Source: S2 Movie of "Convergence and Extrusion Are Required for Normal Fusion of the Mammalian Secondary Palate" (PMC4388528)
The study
The authors film palatal shelves, the two outgrowths that form the roof of the mouth, dissected from E14.5 mouse embryos and kept in explant culture, to see how epithelial cells behave around the time the shelves fuse.

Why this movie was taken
It is a higher-magnification view from the basic description of early fusion, with no drug treatment mentioned. It shows one deep confocal plane (Z7, 35 µm) at the anterior end of the palate, in a region chosen because the shelves had not yet met there. The tissue is K14-Cre; ROSA26 mTmG/+ (stated for the matching figure, not in the movie caption): membrane GFP (green) marks epithelial cells, and membrane tdTomato (red) marks cells without Cre recombination, such as mesenchyme. Single panel; by the paper's axes, anterior-posterior should run horizontally and mediolateral vertically, but which side is anterior is not labelled. One image every 10 min for 8 h 20 min; clock in h:min:s. Scale bar 10 µm.

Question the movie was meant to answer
What do the epithelial cells at the edges of the two facing shelves do over this period, and how do the two epithelia relate to each other?

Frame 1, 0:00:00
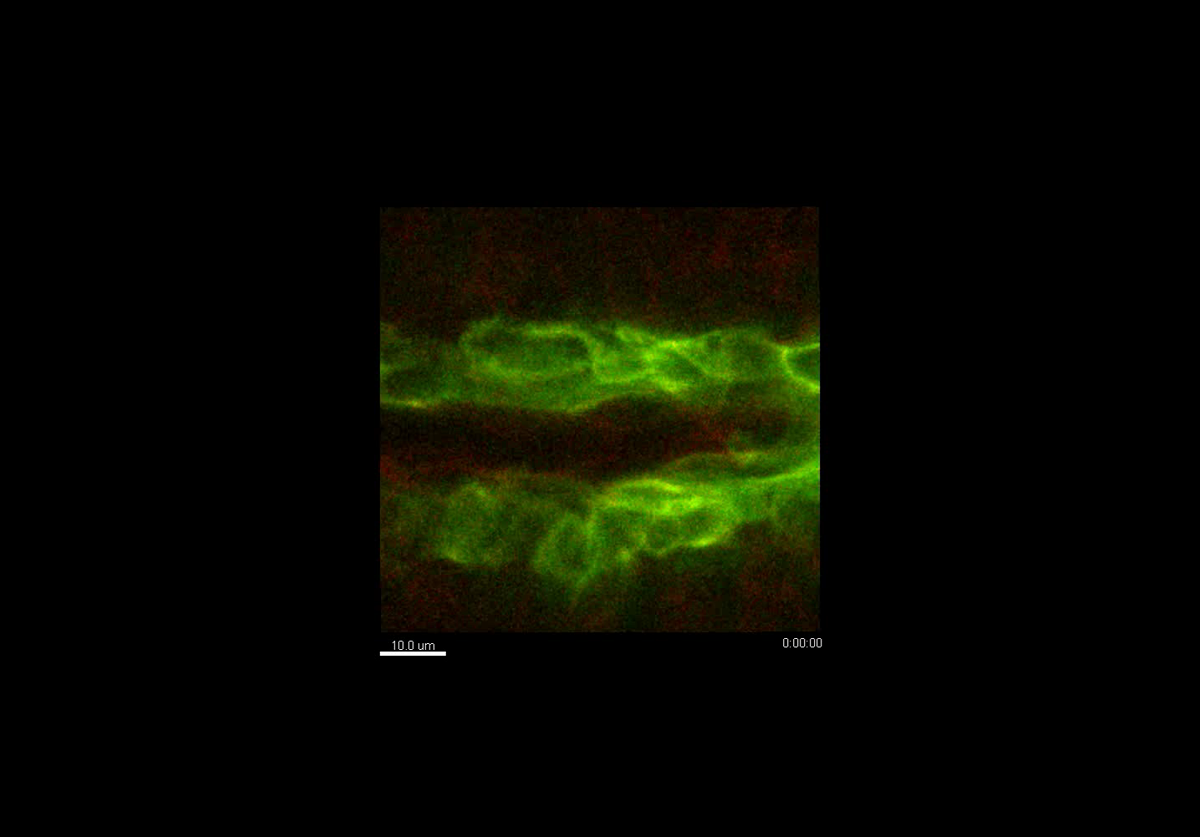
Each palatal shelf is a core of neural crest-derived mesenchyme covered by epithelium: basal cells on a basement membrane, with flat periderm cells over them. In normal palate development the medial edge epithelia of the two shelves meet, adhere and merge into a shared midline seam. That seam is later removed, leaving the mesenchyme continuous across the roof of the mouth. The movie asks how epithelial cells behave just before and during meeting, and whether the two layers stay separate or mix.

At the start, the shelves here are still mostly apart. Membrane GFP outlines two facing epithelia, each roughly one to two cells deep, with a gap about 10 µm wide between them, and only faint tdTomato marks the mesenchyme behind, probably partly because this plane is deep. The gap is not uniform: toward one end GFP-positive membrane spans much of it, so the epithelia may already touch there or be linked just above or below this plane. Near that end, a thin, flattened GFP-positive profile lies along one shelf's free surface, while rounder cells sit deeper. Its shape suggests periderm, but in another mTmG study K14-Cre recombined basal medial edge cells and not palatal periderm [PMC10213314], so it may be a flattened basal-lineage cell. By the same evidence, the weak tdTomato in and beside the gap could be unrecombined periderm, or out-of-focus signal. One still cannot show whether the gap is closing.

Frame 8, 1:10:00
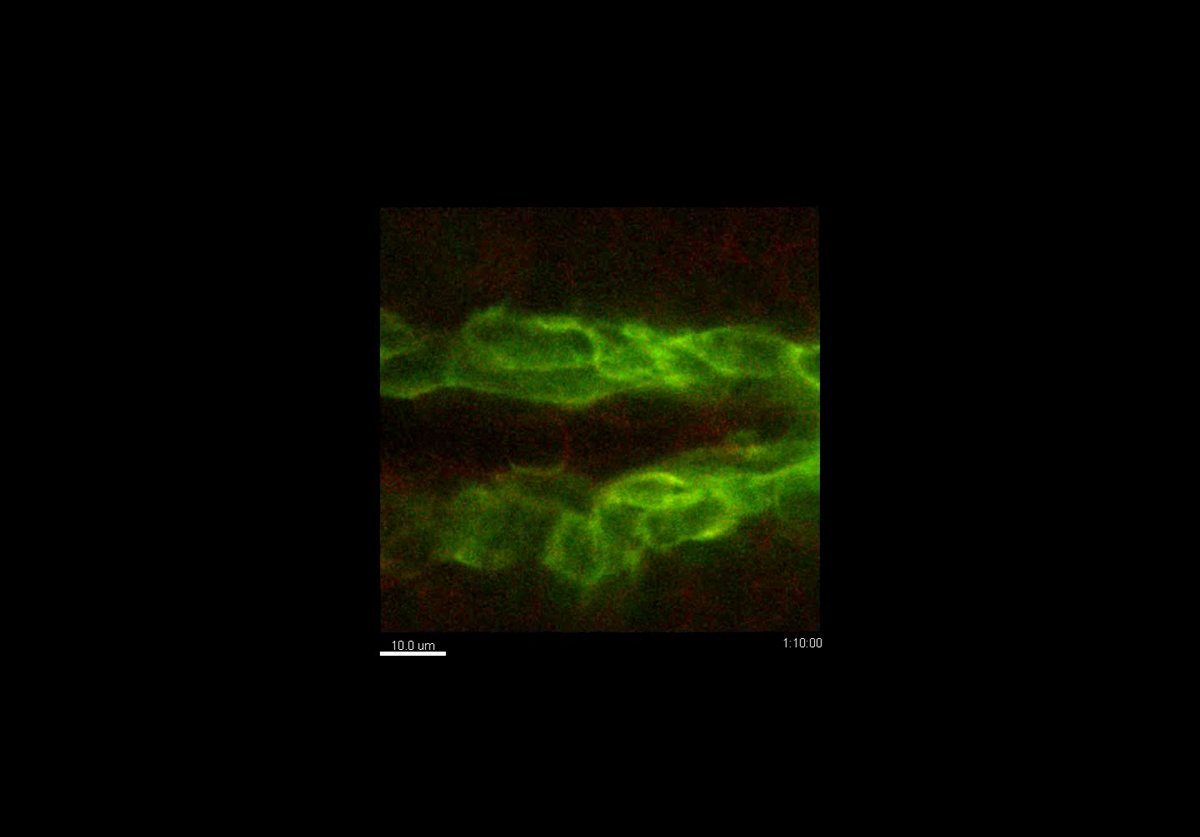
The shelf surface is becoming active before the shelves close, and a very thin strand already crosses the gap. On the shelf with the fainter epithelium, a tiny spike shows by 0:20, and by 0:40 to 0:50 it is a fine GFP-positive strand with a raised tip. From about 0:40, and clearly by 0:50, a faint tdTomato thread runs from the same area across the full width of the gap, about 7 µm here, to the opposite free surface. The GFP-positive strand changes shape between images, so it probably extends and retracts on an actin core, like a filopodium or thin ruffle. The thread carries tdTomato but little GFP, so it probably belongs to a cell without Cre recombination. Periderm is a good candidate, since K14-Cre left palatal periderm unrecombined in another mTmG study [PMC10213314]; older tdTomato persisting in recombined membrane is also possible. The thread spans the gap in this plane, but whether it adheres to the opposite epithelium is not shown.

The shelves have not drawn together: their cell bodies keep their spacing, and the open part of the gap is, if anything, slightly wider. The GFP-positive epithelia still approach each other only at the same end. Most cells keep their neighbours, with small shifts in outline and no visible mixing between shelves.

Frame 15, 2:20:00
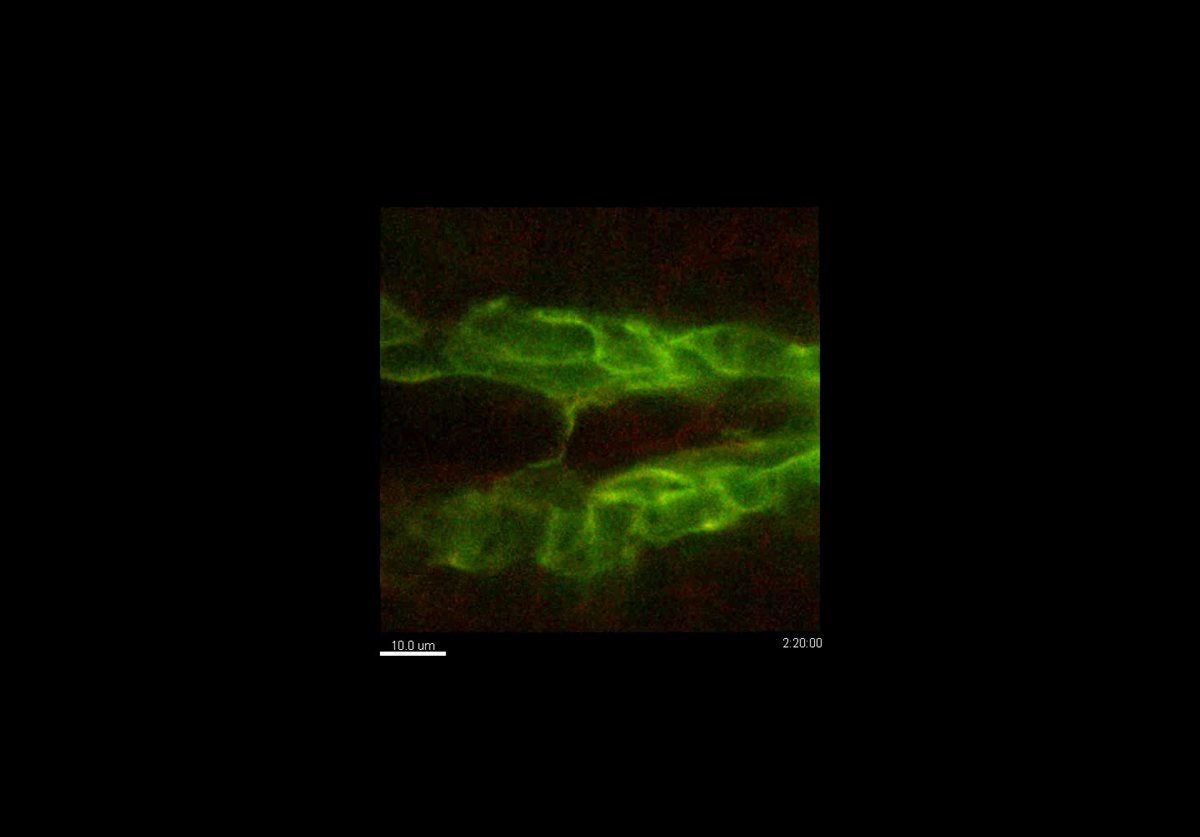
The two epithelia have made their first GFP-positive link across the open gap in this plane: a thin membrane bridge about 9 µm long. Through 2:00 the faint tdTomato thread still spans the gap from its short GFP-positive base on the fainter shelf. At 2:10 the opposite epithelium abruptly puts out ragged, ruffle-like protrusions at the place the thread reaches, and by 2:20 they have resolved into one GFP-positive strand that runs to the base along nearly the thread's path. The opposite epithelium therefore seems to add membrane along an existing strand, probably by actin-driven extension followed by adhesion. The thread may have served as a guide, though a bridge moving in from another depth could look similar.

The surface at the bridge's root is drawn to a peak, which suggests tension, but a broad protrusion base would look alike. The shelves have not been pulled together: their cell bodies have kept their spacing since the start, and the open gap beside the bridge has widened by a few micrometres. Cell bodies stay in their own epithelium. Dim tdTomato on only one side of the thread suggests it may edge a thin unrecombined sheet, perhaps periderm, rather than be a lone filopodium.

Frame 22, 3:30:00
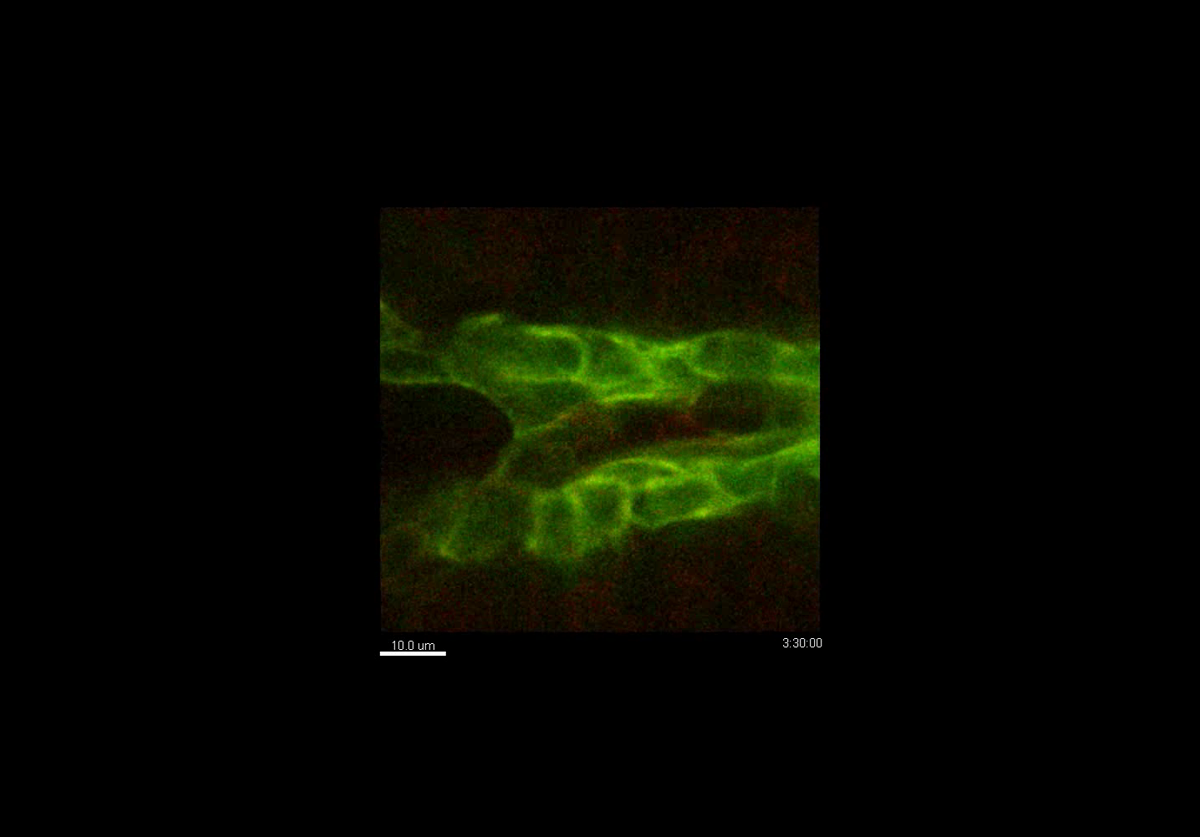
The thin bridge has become a broad cell-to-cell junction, so the epithelia are now joined across what was open gap. The change is fastest at first: by 2:30 the strand is short and thick with a ruffle beside it, and by 2:40 a cell bulging from each shelf meets the other at a point. From 3:00 to 3:30 that contact lengthens into an oblique membrane line about 13 µm long, while the edge of the open gap retreats several micrometres, more than tissue drift explains. This looks like zippering, probably by actin-driven spreading and cadherin adhesion, though cells moving in from another depth could contribute.

The shelves themselves now draw together: after keeping their spacing until 2:20, the two epithelia approach by about 4 µm in 70 minutes, each moving about 2 µm toward the other. The bridge may be pulling them, and the smooth concave edge suggests tension, but an approach driven by the whole shelves could equally be what broadens the contact. The fainter shelf's contacting cell has weak GFP and some tdTomato, so the earlier thread was more likely a cell edge than a lone filopodium; periderm remains possible. The membrane line still separates the layers, with no mixing visible, and a dim, incompletely filled pocket with hazy tdTomato remains beyond the junction.

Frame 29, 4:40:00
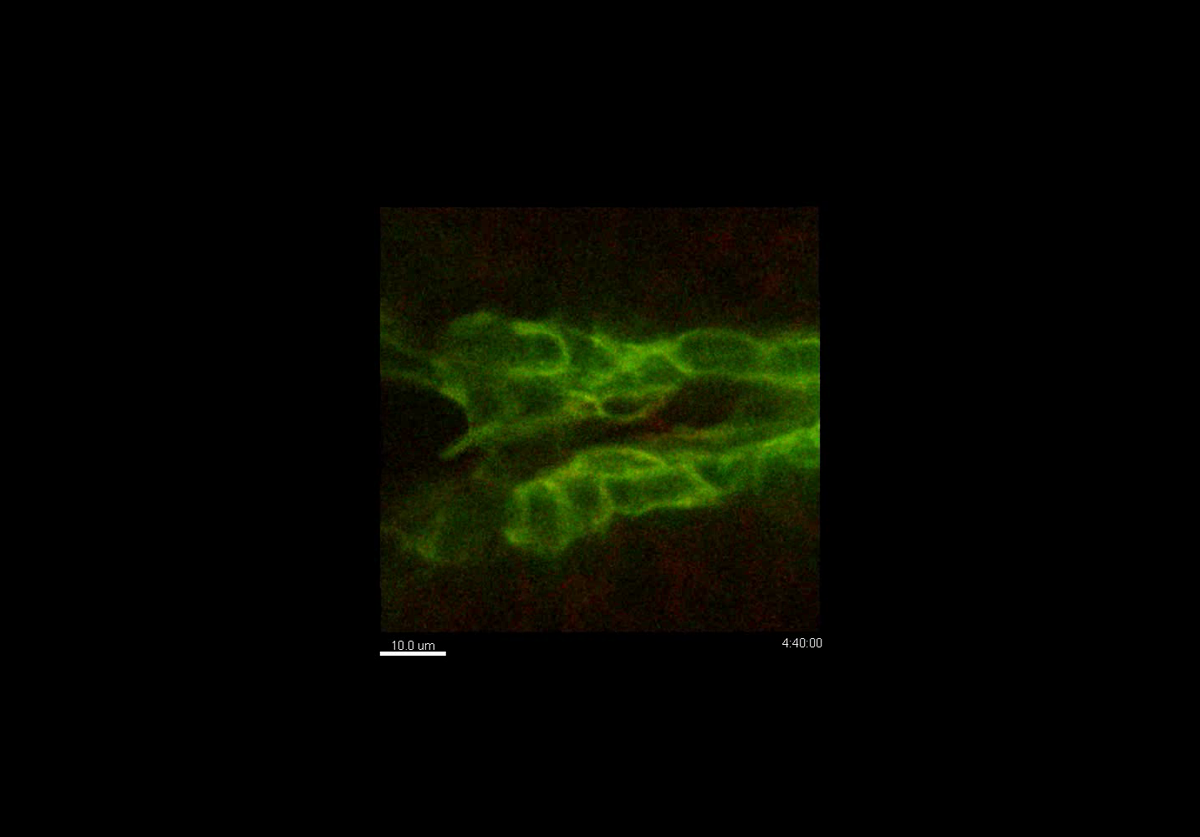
The junction is still zippering into the open gap, more slowly than during its initial broadening. The gap's edge recedes about 6 µm, but roughly half of that is tissue drift shared by both shelves. The GFP-positive membrane line now runs about 16 µm from that edge. Between 4:30 and 4:40 a straight spur, 5-6 µm long, appears ahead of it along the facing shelf. Dark open gap reaches back beneath the spur, so it is not yet contact: it may be a leading lamella of one epithelium probing ahead of the junction, or an existing membrane entering the plane.

Within the pocket, an outlined profile about 9 by 3 µm emerges beneath one epithelium from 3:50 and is well defined by 4:20. A surface cell or process may be bulging in to fill the space, but its dark interior could also be lumen enclosed by protrusions. Dim tdTomato persists beside it, and much of the pocket stays open.

The approach of the shelves has slowed to about 1 µm over this interval, so contact is now spreading mainly through local membrane remodelling. No cell visibly crosses between epithelia.

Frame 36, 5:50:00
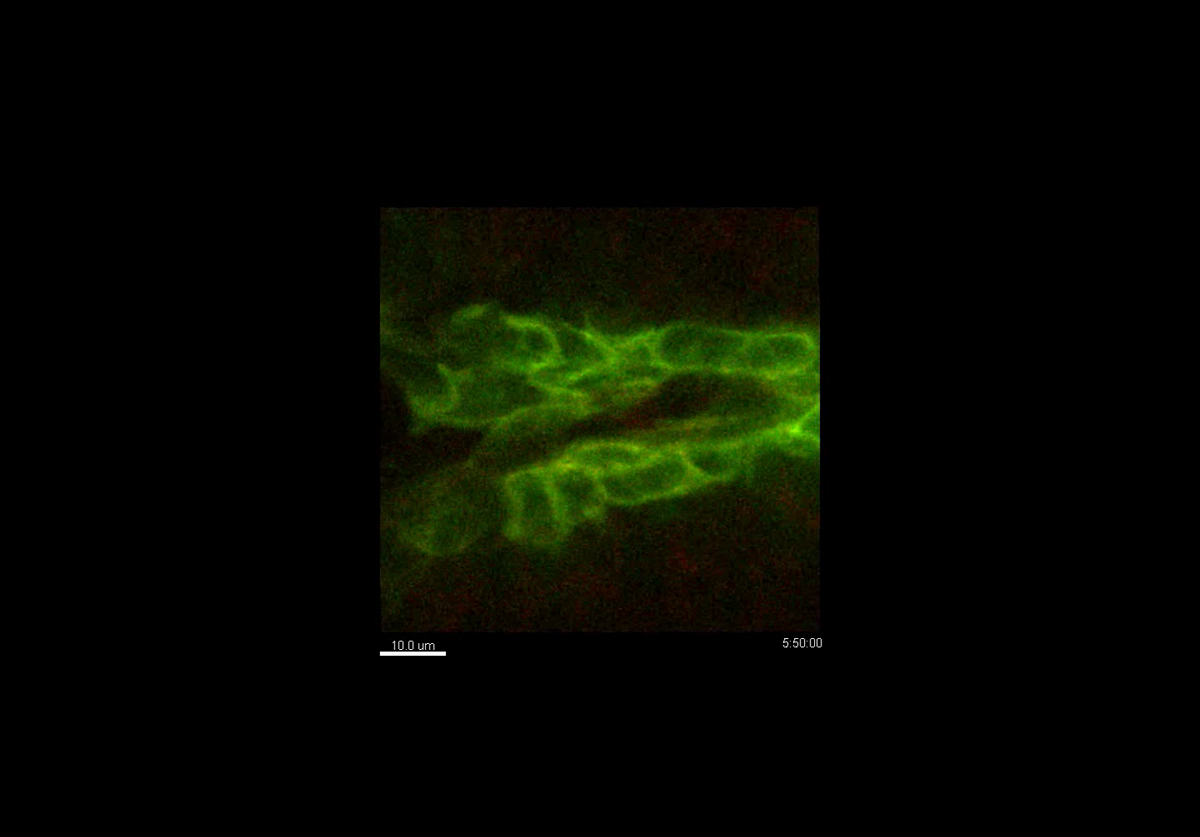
The epithelium that first sent out ruffles is now pushing out into the open gap, but the two-sided junction is not advancing with it. From about 4:50 to 5:00 a curved membrane is visible at its margin, and from 5:10 a dimmer compartment lies ahead of it, becoming a rounded bulge by 5:50. The free edge is about 8 µm farther out, of which roughly 2 µm is shared tissue drift. This could be a cell or broad lamella spreading by actin-driven protrusion, or the next cell along the epithelium sliding in from beside or from another depth.

Beneath it, a dark cleft separates this overhang from the facing shelf's rounded cell, and the earlier spur has become the overhang's leading corner. The outer end of the contact behind stays put, leaving a junction about 13 µm long, which suggests it is holding rather than zippering.

In the pocket, the outlined profile fades after 5:00 into a mixed GFP and tdTomato patch, so it collapsed, merged with neighbouring membrane or left the plane. The larger cavity persists, the shelves are hardly closer, and no mixing is visible.

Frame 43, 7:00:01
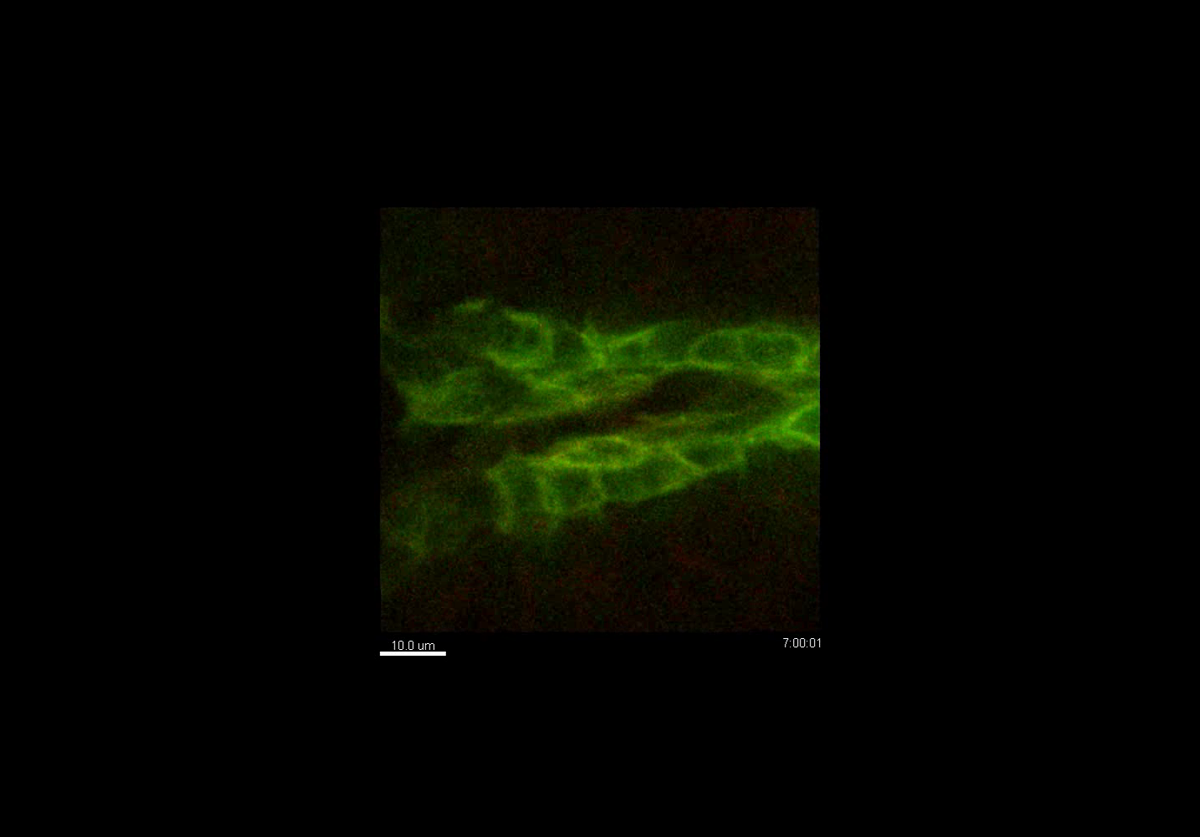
The facing shelf's bridging cell loses its outline in this plane, so the junction can no longer be followed, but the space it filled does not empty. The rounded, weakly GFP-positive cell still arches up against the opposite epithelium at 6:20. By 6:40 its outline is faint, and at 7:00 a dim band about 4 µm wide separates the overhang from the facing shelf's columnar cells. That band still carries diffuse GFP and tdTomato, close to the level of the cell's interior at 5:50 and roughly twice that of the open gap, so it is not a clear lumen.

The cell has therefore more likely slid out of focus or flattened, perhaps with its contact intact, than left an open channel. The fading of neighbouring deeper outlines also fits a change of depth. Detachment and retraction remain possible; one plane cannot decide.

The opposite epithelium keeps its overhang, but the free edge moves no more than the tissue drifts. Its internal curved membrane disappears and its underside becomes a smooth line, as if protrusion has paused. A flattened surface cell still caps columnar cells on the facing shelf. The shelves remain linked at the far end, and no mixing is visible.

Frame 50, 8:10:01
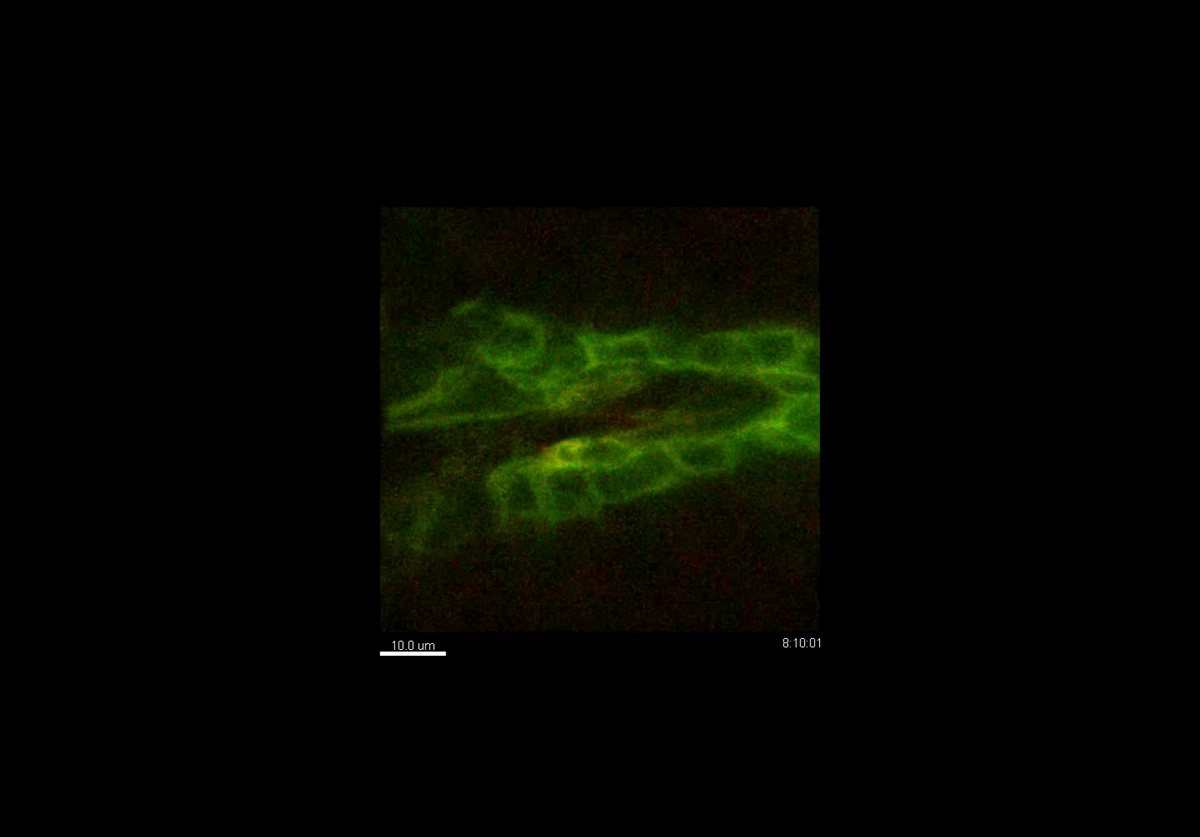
The facing shelf's flattened surface cell is remodelling. By 7:10 to 7:20 its end nearer the open gap brightens in both GFP and tdTomato, while the columnar cells beneath do not. At 8:00 to 8:10 that end resolves into a compact ring about 4 µm across with a tdTomato-rich tip, set against a dimmer compartment. The cell may be contracting and folding its membrane, perhaps before leaving the surface, but a second cell sliding into this plane would look similar. Its strong GFP does not identify it as periderm, and no extrusion is visible.

The opposite epithelium's overhang resumes slow spreading from 7:10: its free edge moves about 2 µm farther, only 1-2 µm of it beyond tissue drift, and from about 7:30 to 7:50 its two membranes taper into a thin wedge, suggesting a leading lamella. The pause was therefore brief.

The dim band between overhang and facing shelf stays 4-6 µm wide and still holds diffuse GFP and tdTomato where the bridging cell had been, and no sharp contact line returns. The columnar cells beneath keep their neighbours. Near the movie's end, the epithelia remain active, linked at the far end and unmixed in this plane, without having formed a continuous seam.

